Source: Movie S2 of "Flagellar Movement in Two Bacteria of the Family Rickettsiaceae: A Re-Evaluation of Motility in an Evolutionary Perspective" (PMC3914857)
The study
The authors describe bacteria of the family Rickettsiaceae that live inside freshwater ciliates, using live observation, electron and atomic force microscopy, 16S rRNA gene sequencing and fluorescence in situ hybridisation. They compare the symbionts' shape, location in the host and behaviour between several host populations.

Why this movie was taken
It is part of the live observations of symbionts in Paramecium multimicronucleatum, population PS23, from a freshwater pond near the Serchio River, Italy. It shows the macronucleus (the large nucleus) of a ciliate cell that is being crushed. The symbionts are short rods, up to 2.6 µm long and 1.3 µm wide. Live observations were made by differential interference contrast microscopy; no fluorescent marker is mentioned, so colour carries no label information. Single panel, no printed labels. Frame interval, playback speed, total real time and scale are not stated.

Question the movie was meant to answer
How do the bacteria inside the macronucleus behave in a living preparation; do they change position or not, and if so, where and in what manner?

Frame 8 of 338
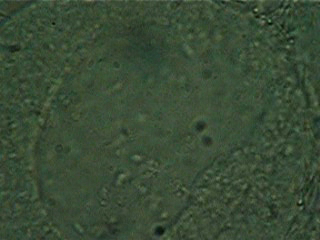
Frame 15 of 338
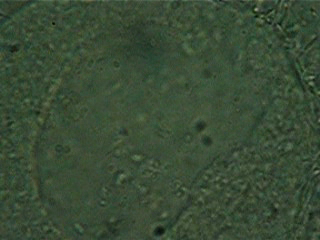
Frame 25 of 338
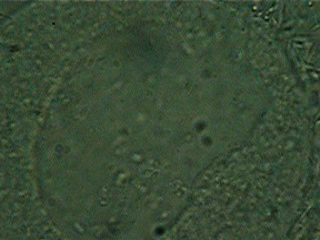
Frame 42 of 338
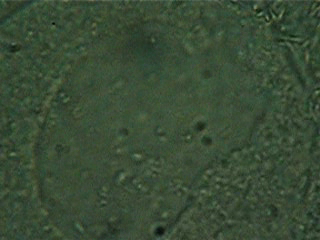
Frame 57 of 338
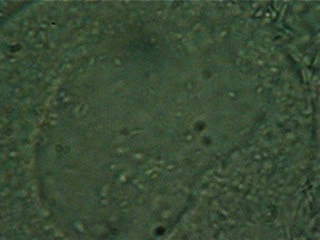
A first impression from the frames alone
Host cilia slow and nearly freeze while the bacteria keep swimming. In the first ~60 frames the marginal cilia take a new arrangement at nearly every sampled frame. The upper tuft then keeps almost the same shape around frames 116-145, and a bright short shaft farther along the margin stays at about the same place around 86-164. Over the same periods the rods show no obvious loss of speed. If real, the motor of the bacteria does not fail in step with the host's dynein-driven cilia. Many Rickettsiaceae can import host ATP (established knowledge), so a gap between host and symbiont energy failure would be informative. That the slowing reflects loss of host ATP is a guess. Crowding of cilia under the coverslip or Ca-dependent arrest are alternatives.

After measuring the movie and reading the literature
Host cilia slow while nuclear bacteria keep swimming
In one Paramecium cell being crushed, all four measured stretches of cilia along its edge slow (to between about a quarter and two thirds of early motion) without stopping altogether, while the moving bacteria in its nucleus show no detectable loss of speed; why the cilia slow was not tested.

The cause of the slowing is untested: no movie measures ATP or releases the pressure, and the frame rate is unknown. What follows rests on one crushed cell.

The first reader saw host cilia slow and nearly freeze at the cell edge while bacteria in the macronucleus swam on. The slowing is real; the near-freeze is only local. Between early focus-stable frames and frames 190-337, flow fell in 4 of 4 marginal regions: to about a quarter at the lower right, a third outside the upper margin, half at mid margin and two thirds in the upper tuft. Cytoplasm measured in the same way did not change. There are no repeated frames. The tuft, quiet at frames 110-200, changes faster again around 200-230 and 290-320. The stationary bright shaft is genuine, but other structures slide past it. Some hairs stay attached and swing; much of the motion is one-way and without a beat peak, so streaming may contribute and the ratios are not beat frequencies.

Moving bacteria do not detectably slow: 2.3 px/frame in 11 early tracks, 3.7 in 37 late ones, with synthetic rods correctly recovered. The ratio interval, 0.86-2.19, allows a small fall and does not establish a rise. Stopped rods were not measured, and detections fall by about half in the last 18 frames, for reasons not tested.

Movie S3, another strain, is the useful comparison. In its one cell the cilia become almost static at about frames 300-500 and then beat again, while image change in the nuclear channels is constant. Ciliary quiet can thus be reversible and unrelated to the bacteria. Against leaning on this too hard, the nearby cytoplasm also changed during the pause, rods were not tracked there, and the lower margin in S2 slows without recovery. A lasting ATP failure is therefore not needed, but not excluded. Uneven slowing fits a local or regulated cause better than a uniform run-down (inference).

The source paper already says that bacteria in crushed preparations stop only minutes after contact with the outside, and do not slow inside nuclear-envelope vesicles until these dissolve. A later paper notes that bacteria released by squashing still move. What is left as new is the comparison with slowing cilia in one cell, a small addition to a known persistence. A decisive test would film an ATP reporter, ciliary beating and bacterial speed together at a stated frame rate, then release the pressure to see whether the cilia restart.

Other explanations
1. Loss of host ATP slows dynein first while bacteria retain energy: ~15%. FOR: gradual fall at the lower margin without recovery; beat frequency follows ATP in Chlamydomonas. AGAINST: regional inequality, tuft re-activation, reversible pause in S3. No ATP test possible here.
2. Much of the motion is medium or debris streaming past slackening cilia: ~15%. FOR: one-way drift (directed fraction 0.58-0.77 early), no beat peak, structures passing a stationary shaft. AGAINST: curved hairs that stay attached and swing, frames 84-104 and 278-302 (by eye). A mixture is plausible; individual cilia were not traced, so the flow ratios are not beat frequencies.
3. Focus, codec or frame-rate artefact: <5%. AGAINST: no duplicates, cytoplasm ratio 0.90-1.06, and rods that do not slow with the cilia, which argues against a changed frame interval.
4. Bacterial speed really rises during crushing: not established (interval includes 1; 11 early tracks; no trend after frame 90). For it: all-track Spearman 0.31, p=0.006, and 0.41, p=0.001 for x<200.

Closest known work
Nearest: PMC3914857 (opened): same movie; persistence of swimming in crushed hosts and nuclear vesicles reported in words. Left as new: only the within-cell comparison with slowing cilia, in one cell.
PMC7183750 (opened, passages): 'after ciliate cell squashing, the released bacteria were still capable of movement'. Same symbiont and host species, other strain; no cilia timing, personal observation.
PMC7721670 (opened, passages): 'incessant motility' in the macronucleus; living cells viewed in a compression device. No comparison with host decline.
PMC7857514 (opened, passages): beat frequency follows ATP by Michaelis-Menten kinetics in Chlamydomonas models. Bears on the ATP rival only.
PMC4541324 (search result only, not opened): Paramecium behaviour in tight confinement.
Searches 24-27 and 34-36 gave no paper timing ciliary slowing against symbiont motility; they cover titles and abstracts only.

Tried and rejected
Whole-frame difference: dominated by codec keyframe spikes about every 30 frames, replaced by regional correlation and flow. Spectra for a beat frequency: no clean peak, so none claimed. Longer automatic tracks: some join different rods or static texture, so only straight 5-frame segments were used. Bacterial speed-up: not claimed despite p=0.006 over all tracks, because early tracks are few, focus changes, and no trend remains after frame 90. Drop in detections at 320-338: unexplained. S3 raw differences: 351 of 557 differences are <0.05 (repeats), so only frames with new content were compared.

